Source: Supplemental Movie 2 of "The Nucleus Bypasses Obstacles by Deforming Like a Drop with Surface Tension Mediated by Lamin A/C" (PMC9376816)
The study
The authors culture cells on arrays of thin, fibronectin-coated vertical microposts that stand in for slender obstacles such as collagen fibers, film cells and nuclei migrating among them, and test the role of the nuclear lamina protein lamin A/C.

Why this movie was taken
Most experiments use flexible PDMS posts about 5 µm tall, similar to the height of a nucleus, which can bend or be passed over. Here the posts are silicon, 11 µm tall and more rigid. The cell is an NIH 3T3 mouse fibroblast stably expressing GFP-BAF, with no drug treatment mentioned. GFP-BAF marks the nuclear envelope; a local build-up of it is used as a sign of envelope rupture. Time-lapse confocal imaging, single panel. The paper describes GFP as green and posts as red, but these frames are greyscale, with no separate post channel evident and no post labels. The clock runs from 00:00 to 08:30 h over 52 frames, so about 10 min per frame if evenly spaced. Scale bar 10 µm.

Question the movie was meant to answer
What happens to the shape, position and envelope of the nucleus over time in a cell among tall, rigid posts?

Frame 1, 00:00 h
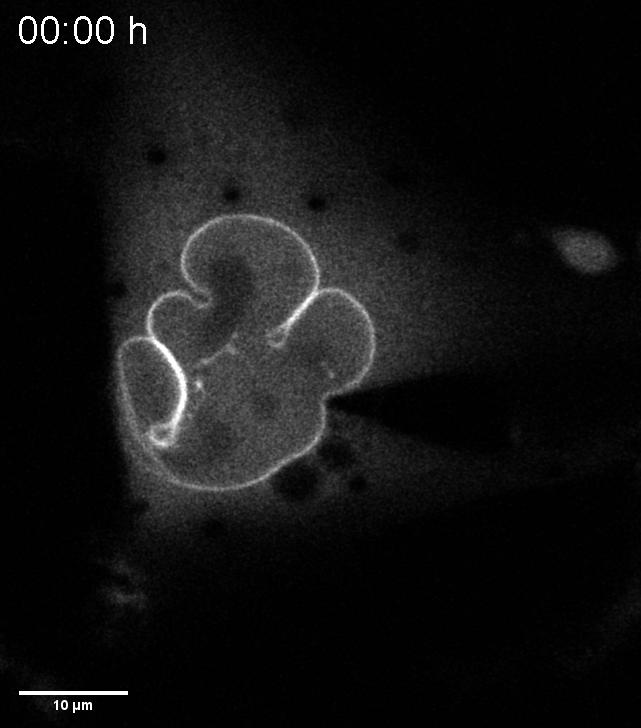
This fibroblast carries a nucleus whose shape reflects a balance: actomyosin and microtubule forces push and pull it, while the lamina and chromatin resist. BAF is a small DNA-binding protein that links chromatin to inner-membrane LEM-domain proteins and lamins, so GFP-BAF outlines the envelope, with a mobile pool in the nucleoplasm and cytosol. In other work, cytosolic BAF rapidly binds DNA exposed at a rupture, making a bright focus. The experiment asks whether tall, stiff posts, which the nucleus cannot easily bend or ride over, indent, trap or break it as the cell moves.

The nucleus is already severely deformed, about 25 µm across and divided into rounded lobes by deep, narrow infoldings. The lobes remain joined in this plane, except that the leftmost looks almost separate and may connect out of focus. Smooth, convex lobes between sharp clefts suggest an envelope pushed around local obstacles; the small loops at two cleft tips probably mark posts, though posts are not labelled. A cell-free gap between cytoplasmic arms also reaches an indentation. The envelope looks continuous. The brightest segments lie where two envelope sheets press together, so they need not mean rupture. Dark patches inside are probably nucleoli; dark cytoplasmic spots could be vacuoles, lipid droplets or posts.

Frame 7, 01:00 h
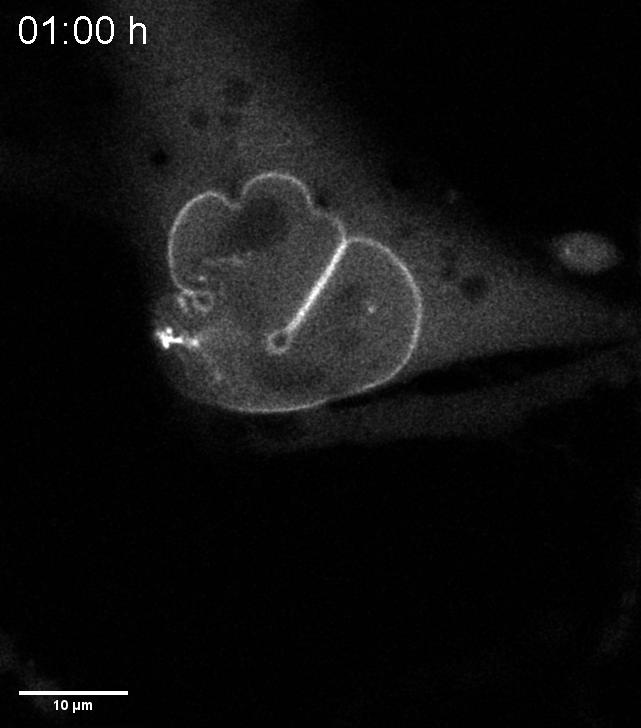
The nucleus is being driven through the posts from its rear, and its trailing end has now come free, perhaps tearing as it did so. For about 50 minutes the trailing lobe shrinks while the right-hand lobe grows, so nuclear contents probably flow around the post as the cleft beside the central post lengthens. Both loops hold position as the nucleus moves past, supporting their reading as fixed posts.

Between 00:50 and 01:00 the lower rear of the nucleus pulls off the trailing post and jumps about 9 µm as the cell rear retracts, probably by actomyosin contraction. An intense, irregular GFP-BAF focus appears at that end, where the rim is faint. This could be a rupture with BAF binding exposed DNA, but the envelope that had wrapped the post has just collapsed there, so crumpled membrane is an equally good explanation. The tip of the old upper-left notch is now a ring of its own, probably around another post.

The advancing front now notches at two formerly dark cytoplasmic spots that never moved, so these are probably posts. The larger dark bodies beneath the nucleus shifted and changed shape, more like vacuoles.

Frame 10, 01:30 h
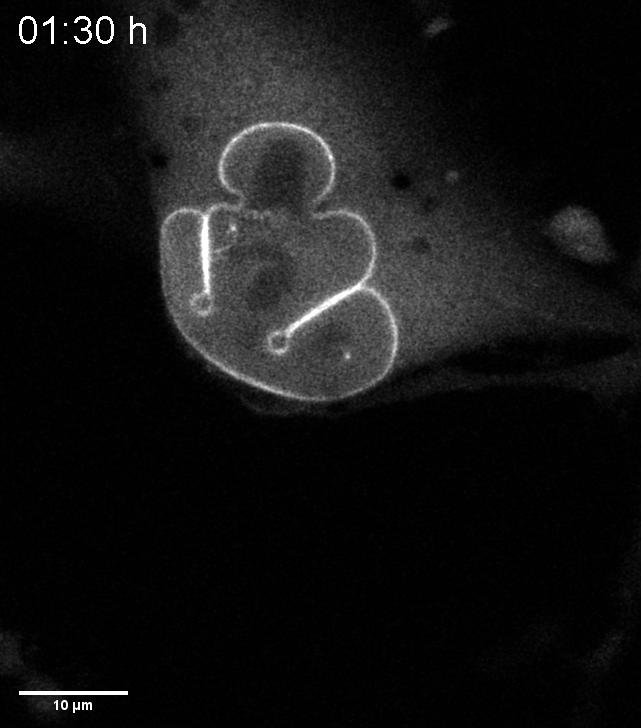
The nucleus is now pushing a new lobe forward between two posts, while its crumpled tail is drawn up and smooths out. The GFP-BAF focus moves with the tail alongside the left post, and at 01:10 it has drawn out into beads and a bright line parallel to the cleft there, as collapsed envelope would. It is gone at 01:30, when the rim is smooth and continuous. Repair could also end the signal: in other work, BAF at ruptures recruits LEM-domain proteins, ESCRT-III, A-type lamins and membrane [PMC8909658]. Loss of focus could contribute too.

The tail did not come fully free of obstacles: it swings around the left post, forming a second tight cleft.

Forward movement is slow at first, then fast after 01:20. The front lobe balloons beyond a neck about 7 µm wide, pinned at the two notches, supporting their reading as posts. A probable nucleolus spans the neck. The right lobe shrinks as the neighbouring shoulder grows and the central cleft swings round, suggesting contents are redistributed around the post, probably under cytoskeletal force.

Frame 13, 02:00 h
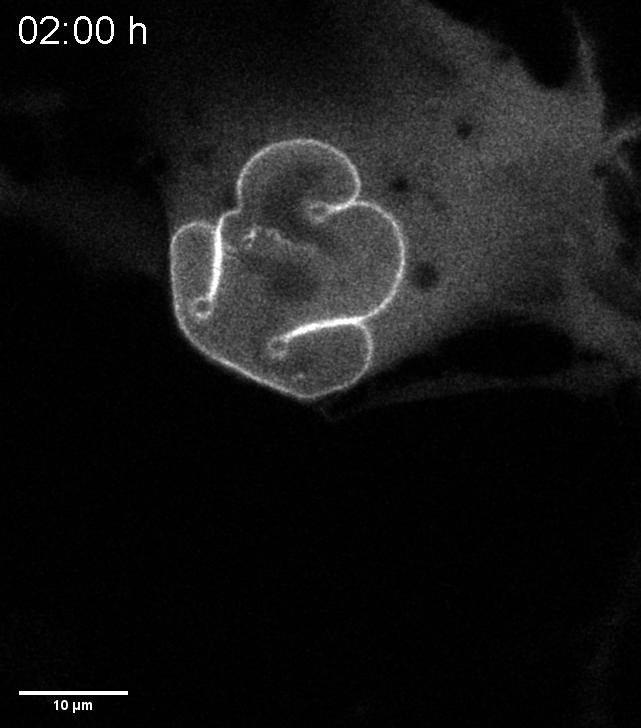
The nucleus stops advancing through the neck and swings sideways, probably because the cell is repolarising. The front lobe swells slightly until 01:40, then its tip draws back a few micrometres by 02:00 and shifts toward the right shoulder. The shoulder bulges outward while the lobe below the central post shrinks, so contents probably keep flowing around that post. Cytoplasm now extends further on the same side, suggesting that new protrusions redirect the pull on the nucleus.

As it turns, the envelope wraps the right-hand neck post: the notch becomes a small loop with a short double-walled cleft, its tip staying put. This strongly supports reading it as a rigid post. The opposite notch becomes shallower. The rear rim straightens and ends in a point next to the retracting cell edge, probably under tension.

No new intense GFP-BAF focus appears, so these strains cause no evident rupture in this plane; the dimmer rim at 01:50 probably reflects focus. The wavy lines inside are probably envelope folds.

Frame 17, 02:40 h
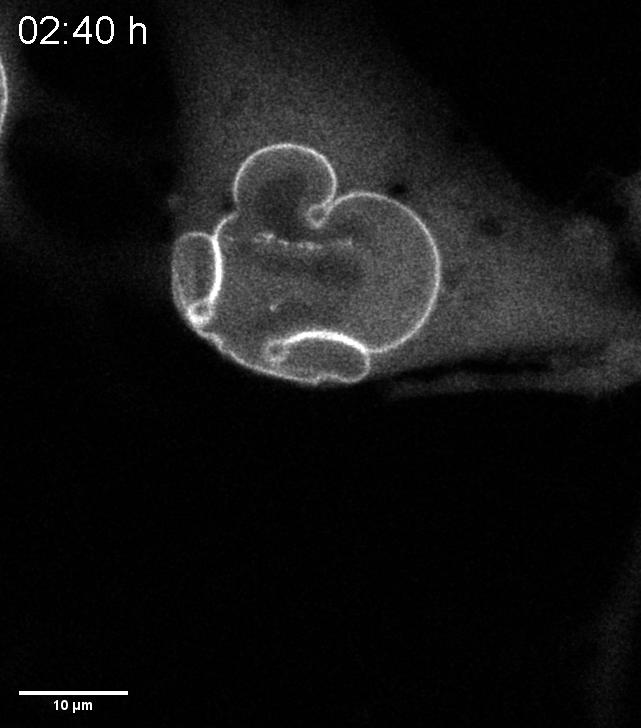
The nucleus now commits to the sideways route, moving its contents into the right shoulder while the other lobes drain. The shoulder bulges about 3 µm further and a probable nucleolus shifts toward it, while the front lobe narrows. The lobe below the central post shrinks mainly after 02:30. Cytoskeletal pull toward the remaining right-hand arm could drive this, but the cell's upper right margin also retracts, so overall contraction may contribute.

The rear envelope begins to wrinkle by 02:30, and by 02:40 its point is gone and the rim has moved forward. The rear attachment has probably released, leaving slack membrane. The inner folds straighten toward the shoulder, consistent with stretch along the new axis.

The post loops stay put, and the shoulder now reaches another stationary dark spot, probably a post; larger, drifting spots are more like vacuoles. GFP-BAF brightens modestly where the left loop meets the rear rim, more likely from crowded envelope than rupture, though a small break cannot be excluded.

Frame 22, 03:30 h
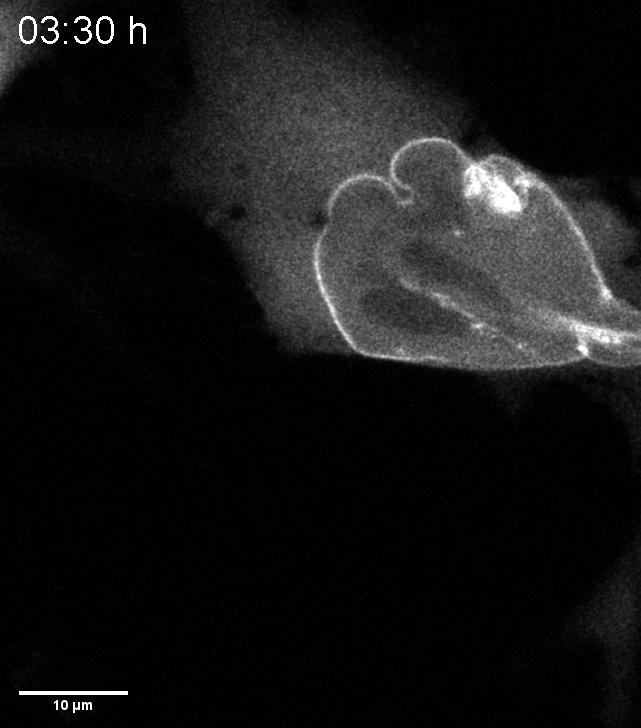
The nucleus escapes two snags in quick succession and then makes its largest jump yet, and its envelope may have torn as it did so. Until 03:10 it barely advances: the lobe below the central post keeps draining and the slack rear envelope crumples into a short fold. By 03:20 that lobe has slipped off its post, the rear rim is smooth and straight, and the leading side bulges between clefts, one at the dark spot ahead of the shoulder, confirming it as a likely post. An intense wedge of GFP-BAF now fills the notch where the freed lobe meets the shoulder. It probably marks the collapsed walls of the old cleft.

By 03:30 the trailing edge has left the left post, and the nucleus has moved about 11 µm in ten minutes while the cell rear retracts, consistent with actomyosin contraction overcoming the posts' hold. The front lobe has withdrawn from the neck, leaving both neck posts as dark spots in place.

A second, larger GFP-BAF patch appears on the leading side at 03:30. It suggests rupture with chromatin exposed there, although crumpled envelope is possible. The bright cleft at the drawn-out right-hand end is probably the 03:20 wedge carried along.

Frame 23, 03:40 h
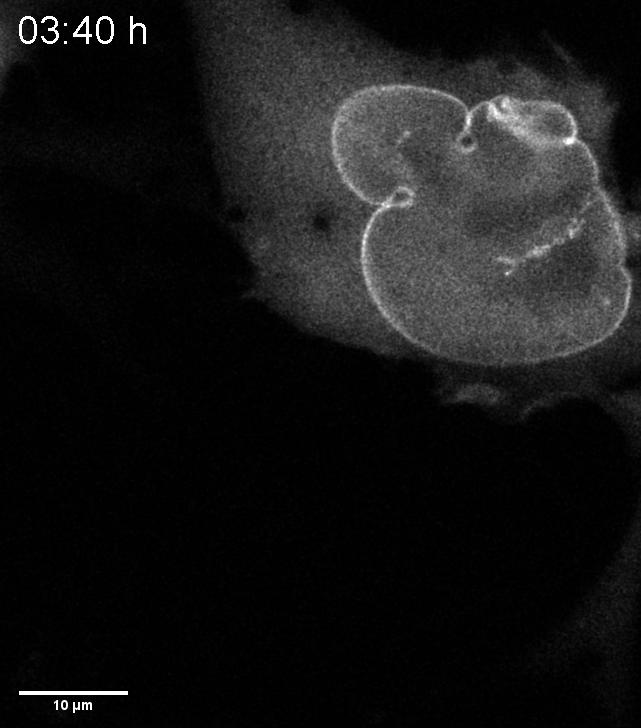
The nucleus recoils from its stretched shape and spreads, while a new lobe squeezes between two posts about 8 µm apart. The drawn-out right-hand end pulls back into view and the straight rear rim becomes smoothly convex, so tension along that axis has probably been released. Its outline in this plane has also grown, from about 395 µm² at 03:10 to about 525 µm². Freed from several clefts, the nucleus has probably flattened and unfolded, although a changed focal plane could contribute.

The inner fold and neighbouring nucleoli shift by roughly 10 µm and turn together, suggesting the nucleus swivels as it rounds. The new lobe advances about 6 µm, and both of its clefts end in loops. One loop has stayed put, supporting its reading as a post; the other is probably a post too.

The large GFP-BAF patch is much dimmer and spread along the base of a small, rim-bounded bulge. This fits BAF dispersing as a rupture reseals, perhaps leaving a herniation, but unfolding membrane could look the same. The bright right-hand cleft has disappeared, as a compressed fold would once the end relaxed.

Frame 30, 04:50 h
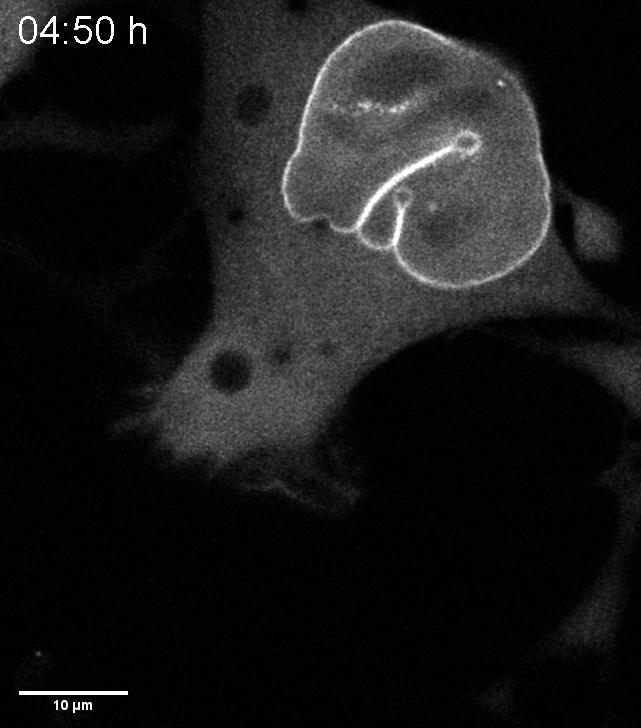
The nucleus swings around the upper post it met at 03:40, abandoning the gap it had entered for a route outside it. By 03:50 a second lobe has grown where the small bulge was, so that bulge was probably a new lobe rather than a herniation. As this lobe enlarges, the inner fold travels about 20 µm around the post, suggesting the interior pivots as contents are redistributed. The lobe in the gap drains, most abruptly between 04:20 and 04:30, leaving a sliver. Both loops stay fixed, confirming them as likely posts.

From 04:30 the cell extends a spiky protrusion toward the lower left, while its right-hand arm thins. This repolarisation probably draws the nucleus back the way it came: the new lobe is now notched by the right-hand neck post that it wrapped from 02:00 to 03:20, this time from the opposite side.

The cleft lengthens to about 13 µm, its brightness explained by two apposed envelope sheets. The earlier GFP-BAF patch is gone by 03:50, consistent with repair or unfolding. A tiny rim focus at 04:20 soon fades, so no new large rupture is evident despite extreme bending.

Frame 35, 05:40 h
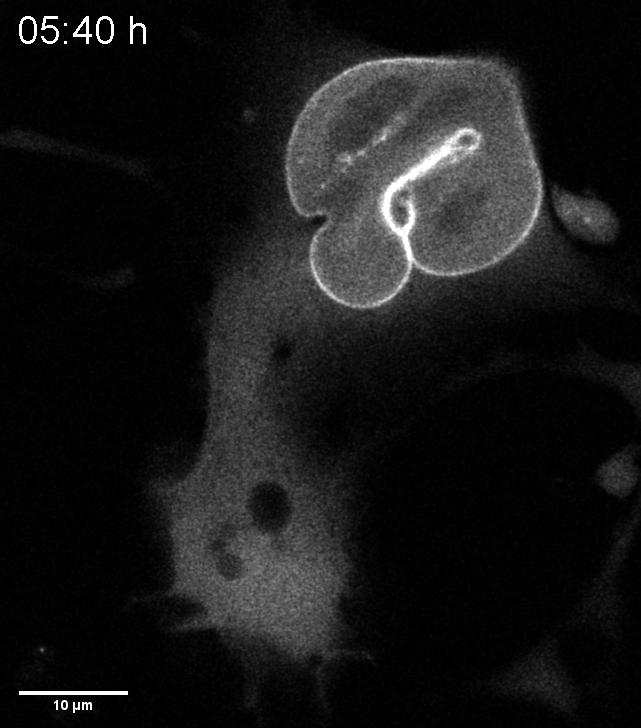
The nucleus is now following the cell's new front, and its interior is squeezing back through a gap it had bulged into at 03:20, now in the opposite direction. The gap lies between the right-hand neck post and the neighbouring shoulder post. The cell's leading end advances nearly 20 µm, while cytoplasm beside and above the nucleus withdraws or thins out of this plane. This strengthens the repolarisation reading and fits a pull toward the front, perhaps helped by contraction behind.

The nucleus barely moves until 05:10. By 05:20 a rounded lobe has bulged past the neck post, and it then grows slowly to about 9 µm across beyond a neck of about 7 µm. The inner fold tilts toward the neck, consistent with contents being drawn that way, and the upper rim shifts forward about 3 µm. The sliver between the two loops collapses, and the new lobe presses against the right-hand lobe, enclosing the shoulder post; the nucleus is now hooked around both this lower post and the upper one.

The cleft brightens and thickens, probably from stacked envelope. Only tiny, transient GFP-BAF foci appear on the rim, so no new large rupture is evident.

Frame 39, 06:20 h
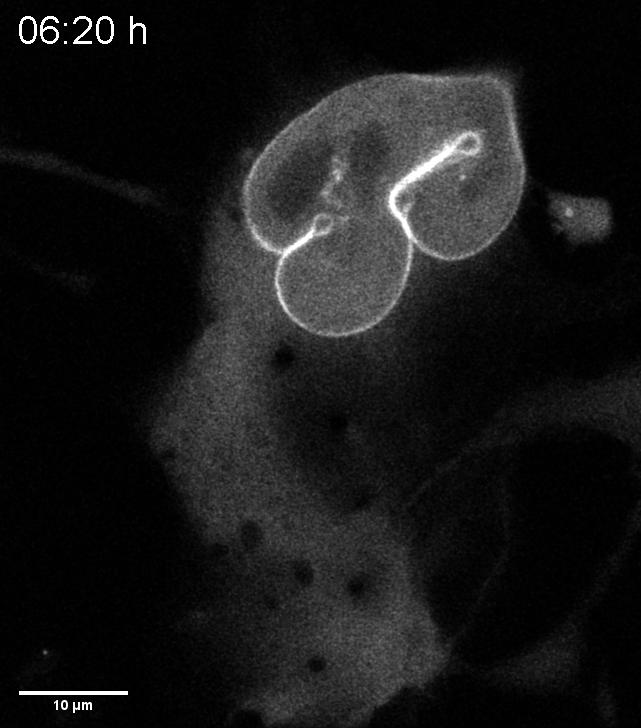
The nucleus keeps draining back through the gap, slowly at first and then in a step after 06:10. The lobe beyond the neck widens from about 9 to 12 µm, while the right-hand lobe shrinks mainly in the last ten minutes. Meanwhile the left shoulder advances 3–4 µm, and the envelope closes around the right-hand neck post of the outward journey, now on the nucleus's left, as a loop with a double-walled cleft about 5 µm long. The loop sits where the same post was wrapped at 02:00, which strongly supports a rigid post.

The inner fold turns and bends toward the neck, consistent with the interior being drawn that way. The cell front extends while its lower-left corner withdraws during the step, so forward pull and contraction may both contribute. The rear envelope rounds by 06:10, then sharpens again to a corner, probably under renewed tension.

A tiny GFP-BAF focus rides the new lobe's rim from 05:50 to 06:10, then disappears. It could be a crease or a small, repaired break; no large rupture is evident.

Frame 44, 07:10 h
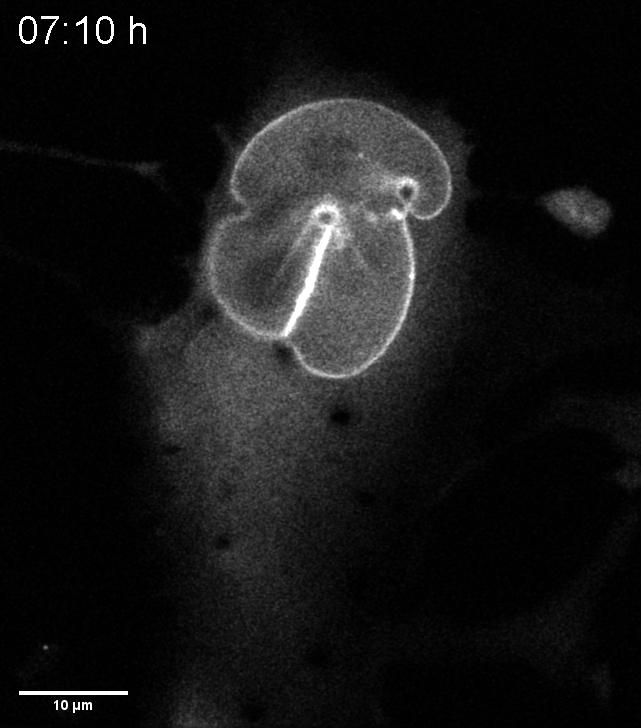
The nucleus drains around its rear post until 07:00, then snaps free of it and shortens. The trailing right-hand lobe shrinks from about 10 to 4 µm across while the front and left lobes advance, so its contents probably flow forward. Between 07:00 and 07:10 the pointed rear rim jumps forward 6–8 µm and rounds up as the cell rear retracts, consistent with stored tension and contraction overcoming the post's grip. The nucleus is still caught on the lower post, now a ring around a dark core.

Around the left post, which stays put, the double-walled cleft lengthens to about 10 µm and swings toward the cell front. Nucleolar dark bands curve around it, then fine folds fan out, suggesting envelope strained by this anchor. The nucleus has now come back among the posts of its outward journey: the left notch sits at the other neck post of 01:00, and the front lobe meets the central post it slipped off at 03:20.

A compact GFP-BAF focus appears beside the lower post at 07:10. It could be a small rupture, but bunched envelope is equally plausible.

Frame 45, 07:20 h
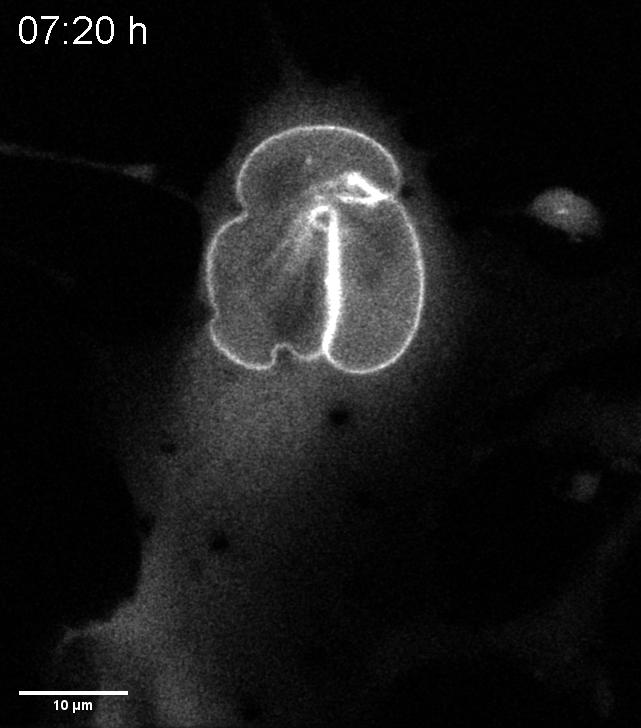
The nucleus slips off the lower post and shifts its volume into the left-front lobe. The post that was ringed by envelope is now a dark spot in the same place, just outside a notch, while the trailing lobe's outer edge has pulled in by 4–5 µm and the rear rim has moved forward 2–3 µm. The left lobe advances about 3 µm and bulges past the old central post, which now notches its front. A second, smaller notch on its outer side matches the left post that held the tail until 03:20. The outline in this plane has fallen from about 450 µm² at 07:00 to 365 µm², probably because the nucleus thickens as the cell contracts, although volume lost through a break is possible.

The anchoring post still holds the nucleus: its loop stays put while the double-walled cleft lengthens to about 13 µm and swings away from the growing lobe, probably displaced by its expansion.

The small GFP-BAF focus is replaced by an intense, V-shaped wedge where the envelope left the lower post. Its two arms suggest the collapsed walls of the old wrapping, as at 03:20, but BAF bound at a rupture is a real possibility.

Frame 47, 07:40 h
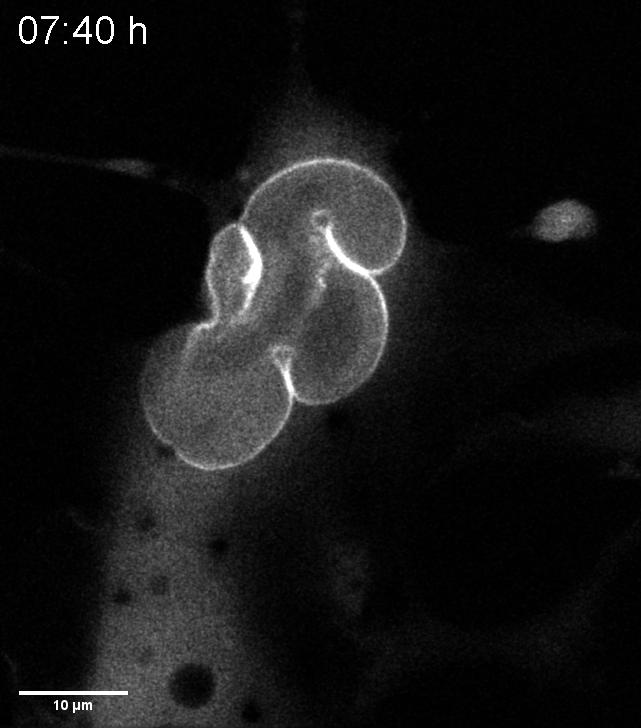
The nucleus pivots around the anchoring post while its contents pour toward the cell front through the next gap, between the old central and left posts. The anchoring loop stays put, but the old trailing lobe shrinks to a small side lobe, its bounding fold travels from one flank over the rear to the other, and the right-hand lobe sweeps up to become the new rear. The double-walled cleft swings the same way, then shortens from about 11 to 6 µm by 07:40 as its walls separate, suggesting that the nucleus is beginning to unwrap.

The front lobe advances about 9 µm and swells to roughly 13 µm across beyond a neck of about 7 µm. The front notch deepens into a fixed loop with a short cleft at the central post, and the trailing post of 00:00 now indents the tip. The extending cell front is consistent with forward pull, although contraction behind may contribute.

The outline recovers to about 410 µm², which argues against a large lasting loss of volume. The V-shaped GFP-BAF wedge becomes a long bright fold, favouring compressed envelope over rupture, though BAF bound at a break cannot be excluded.

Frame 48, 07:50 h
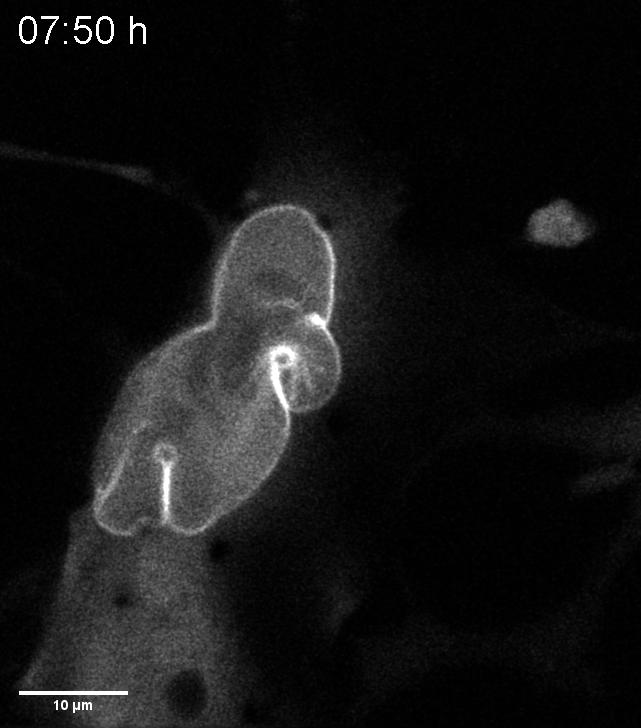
The nucleus unhooks from the post that had anchored it since about 06:20 and surges through the next gap. That post now appears as a dark spot in the same place, just outside a shallow dent in the rear rim. The rear moves in by about 4 µm, while the front advances about 6 µm. Cytoplasm behind the nucleus fades, consistent with rear contraction, though forward pull may also contribute.

Freed of one snag, the nucleus catches on others. The envelope wraps the trailing post it had escaped at 01:00, forming a fixed loop with a cleft about 6 µm long, and another stationary spot notches the new front; it is probably a post. Around the old central post, now holding the trailing side, the ring and cleft brighten and folds fan into a shrunken side lobe, suggesting crowded envelope.

The left side lobe and its long bright fold disappear as that flank smooths, further favouring compressed envelope over rupture. A compact GFP-BAF focus where the rear meets the side lobe is probably the collapsed old cleft, but a small rupture is possible.

